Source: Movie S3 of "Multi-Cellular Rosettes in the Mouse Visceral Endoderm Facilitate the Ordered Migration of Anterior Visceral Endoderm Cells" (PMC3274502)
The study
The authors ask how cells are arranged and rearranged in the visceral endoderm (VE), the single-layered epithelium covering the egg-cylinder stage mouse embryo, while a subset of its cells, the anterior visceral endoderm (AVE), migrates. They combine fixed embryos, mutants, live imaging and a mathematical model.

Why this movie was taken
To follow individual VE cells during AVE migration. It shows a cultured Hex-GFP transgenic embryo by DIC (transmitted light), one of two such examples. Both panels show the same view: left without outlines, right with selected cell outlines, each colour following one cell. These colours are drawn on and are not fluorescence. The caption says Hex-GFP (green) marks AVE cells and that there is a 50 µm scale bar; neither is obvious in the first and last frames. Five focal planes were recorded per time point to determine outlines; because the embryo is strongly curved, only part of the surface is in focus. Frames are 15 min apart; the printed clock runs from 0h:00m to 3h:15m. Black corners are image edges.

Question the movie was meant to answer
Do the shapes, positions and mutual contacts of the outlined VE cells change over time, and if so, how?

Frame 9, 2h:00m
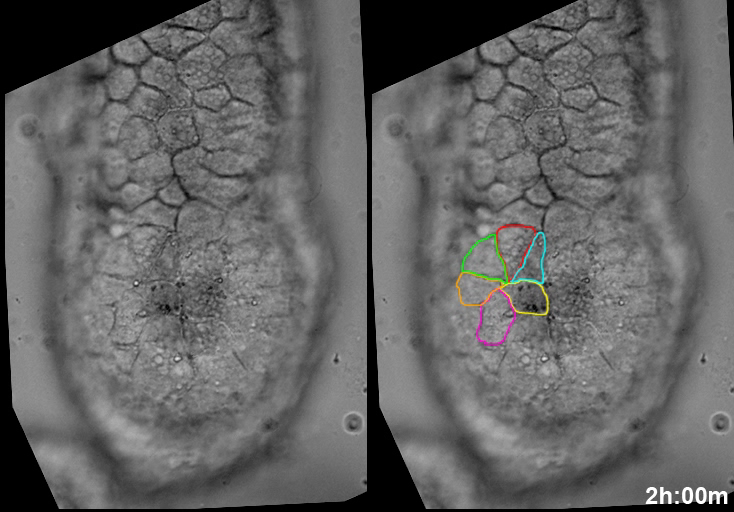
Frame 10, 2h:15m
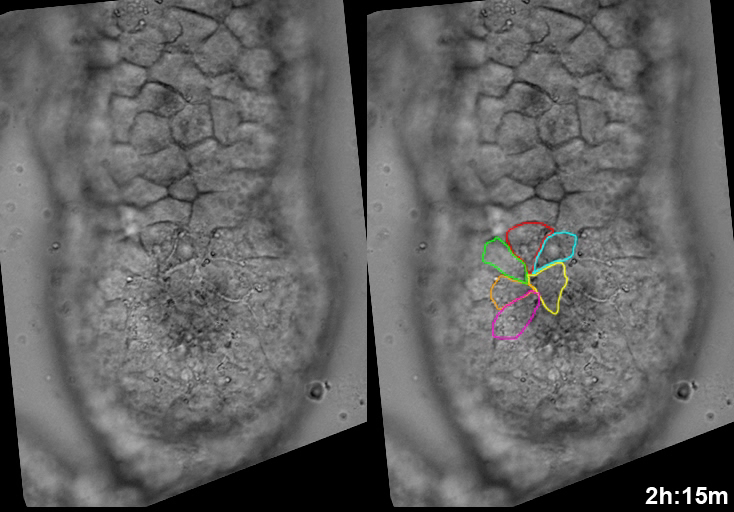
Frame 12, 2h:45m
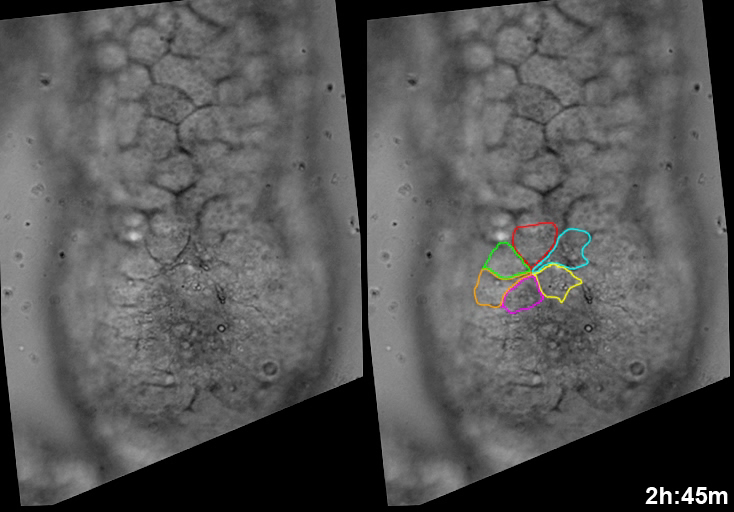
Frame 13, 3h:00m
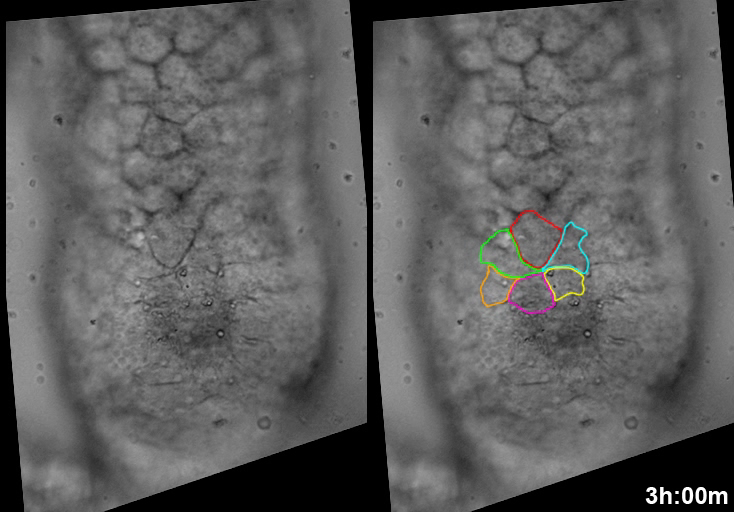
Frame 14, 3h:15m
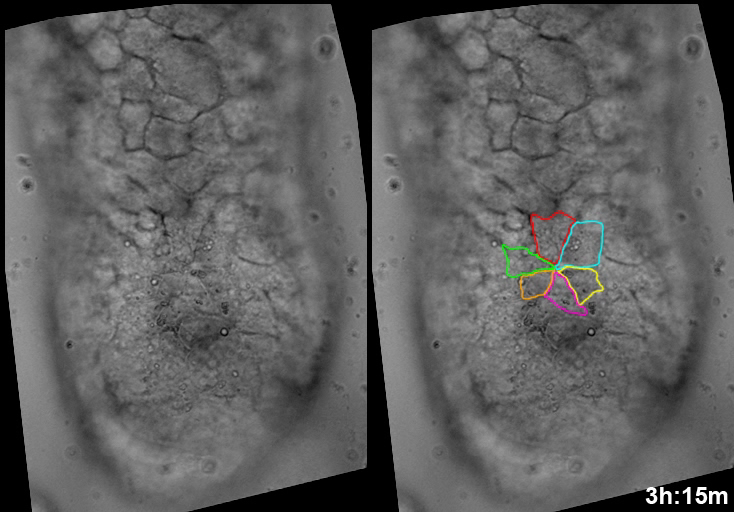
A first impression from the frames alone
The rosette seems to turn as a unit about its hub while cell order is kept. Seen: from 1h:45m to 3h:15m the net angular change, judged by eye from outline centres, has the same sense (counterclockwise as viewed) for all six cells. The first proximal cell goes from proximal and to one side of the hub to directly proximal. The lateral neighbour goes from obliquely proximal to nearly level with the hub. The more lateral cell goes from nearly level to obliquely distal. The distal cell crosses beneath the hub. Steps are uneven: the tapered and second proximal cells turn mostly early, the distal cell mostly in the last interval. Inference: rolling about the long axis would not by itself give a consistent turn around a surface point, and the frames appear rotated to keep that axis upright. A hub that lets cells swivel without exchanging neighbours would be a way to shear the sheet that border counts miss. Residual registration rotation is the main rival.

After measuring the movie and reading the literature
A rosette of embryo cells turns slightly
In one movie, all six traced cells meeting at one point on a mouse embryo's surface ended about 20 degrees further round after 90 minutes with their order kept, but the steps between were uneven, and it is not known whether this is a directed turn, wandering, or the surrounding sheet moving.

The visceral endoderm is a sheet in which cells over the epiblast mix while those over the extra-embryonic ectoderm stay almost still. Movie S3 follows six cells that come to meet at one point, a rosette. The first reader thought the formed rosette turns as a unit about its hub.

Two things count against that and come first. Step by step, only 20 of 36 cell movements are counterclockwise, and the average step is not clearly different from zero (p = 0.08-0.09). And the test that would separate a swivelling rosette from a sheet carrying it round, namely following the untraced neighbours, failed: blocks beside and below the rosette could be matched in only 1 to 3 of 6 intervals, against 6 of 6 for a proximal control block.

The net result is nevertheless as described. Between 1h:45m and 3h:15m, 6 of 6 traced cells end up turned counterclockwise, by 20-31 degrees (mean 26, SD 4). A measure that ignores the hub agrees (26±3), no single cell drives it, and order is kept. Registration explains little: the proximal tissue turns about 4 degrees by a method that recovers injected rotations, and the outline tilts about 2. Rolling of a curved surface may add 2-7.

"As a unit" is not supported throughout. In the first half hour the proximal and right-hand cells turn and the others hardly do (p = 0.02 for unequal turns), then 45 minutes pass without net turn. Before the rosette was complete the same cells wobbled by up to 12 degrees either way. Ending at frame 13 gives 15 degrees. The outlines are hand traced, and raw texture inside the rosette does not confirm the turn.

Relative to the static proximal tissue, 3 of 6 cells slide 20-24 pixels rightward while the red proximal cell stays put. That resembles the lateral movement at the border reported earlier, but the pattern is more rotation than simple shear. The proposal that a hub lets the sheet shear without neighbour exchange is untested.

The other rosette movie gives 18±4 degrees net in the same sense with about 5 of background, but two of five cells barely turn and most comes from one step.

The paper's rosette time-lapse figure, its cultured-embryo polygon data and the text I read report formation, number and role, not turning, and five searches found no report. What remains is a modest net turn in one rosette, unreported, and possibly ordinary wandering or sheet movement.

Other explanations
1. Undirected wobble and hand tracing with favourable end frames, about 0.32. For: 20/36 cell-steps; p = 0.08-0.09; ±12 deg steps before frame 8; frame 14 supplies 11 deg. Against: 6/6 net agreement with SD 4, although coherent wander of the whole patch would also give agreement.
2. Roll or curvature for most of the turn, about 0.15. Hub moves from about 32 to 4 px left of midline; a sphere-like estimate gives 2-7 deg in the observed sense. It contributes; local tilt near the waist is not excluded.
3. Active swivel of the rosette about its hub, about 0.1. For: order kept, little net strain (stretch 1.05, 0.87). Against: unequal cells in 8-10 (p = 0.02), a 45 min pause, no neighbouring-tissue control.
4. Residual registration rotation for the whole effect, about 0.03: explains about 4 of 26 deg.

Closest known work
Nearest opened: PMC3042994 (passages). Same tissue: Epi-VE cells ahead of the AVE distort at the ExE-VE border and move laterally, ExE-VE relatively static. It also reports AVE swirls in Lyn-Celsr1 embryos, a mutant pattern rather than rosette turning. Left as new: a measured net turn of one formed rosette (weakly, a second) with neighbour order kept.
PMC4216468 (passages): review; lateral displacement and rosettes, no turning found.
PMC11511681 (passages): AVE imaging, no rosette turning found.
PMC10259515 (abstract passage): zebrafish hair-cell pairs rotate up to 180 deg about their centre; pairs, another organ.
PMC4682055 (abstract only): Drosophila genitalia rotation by junction remodelling; neighbours change.
PMC11500814 (abstract only): vertex model of rosettes.

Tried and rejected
Outline-pixel and convex-hull centroids were distorted by shared borders and replaced by filled regions. Automatic S2 segmentation failed for magenta and green; read from a grid instead. Full-resolution registration printed nothing; rerun reduced. Raw texture of the rosette does not confirm the turn: consecutive steps mostly peaked at 0 deg and the 36-deg peak for 8-14 had NCC only 0.20. Flanking Epi-VE blocks were mostly unmatchable, as was distal texture. AVE side: no green in S3.

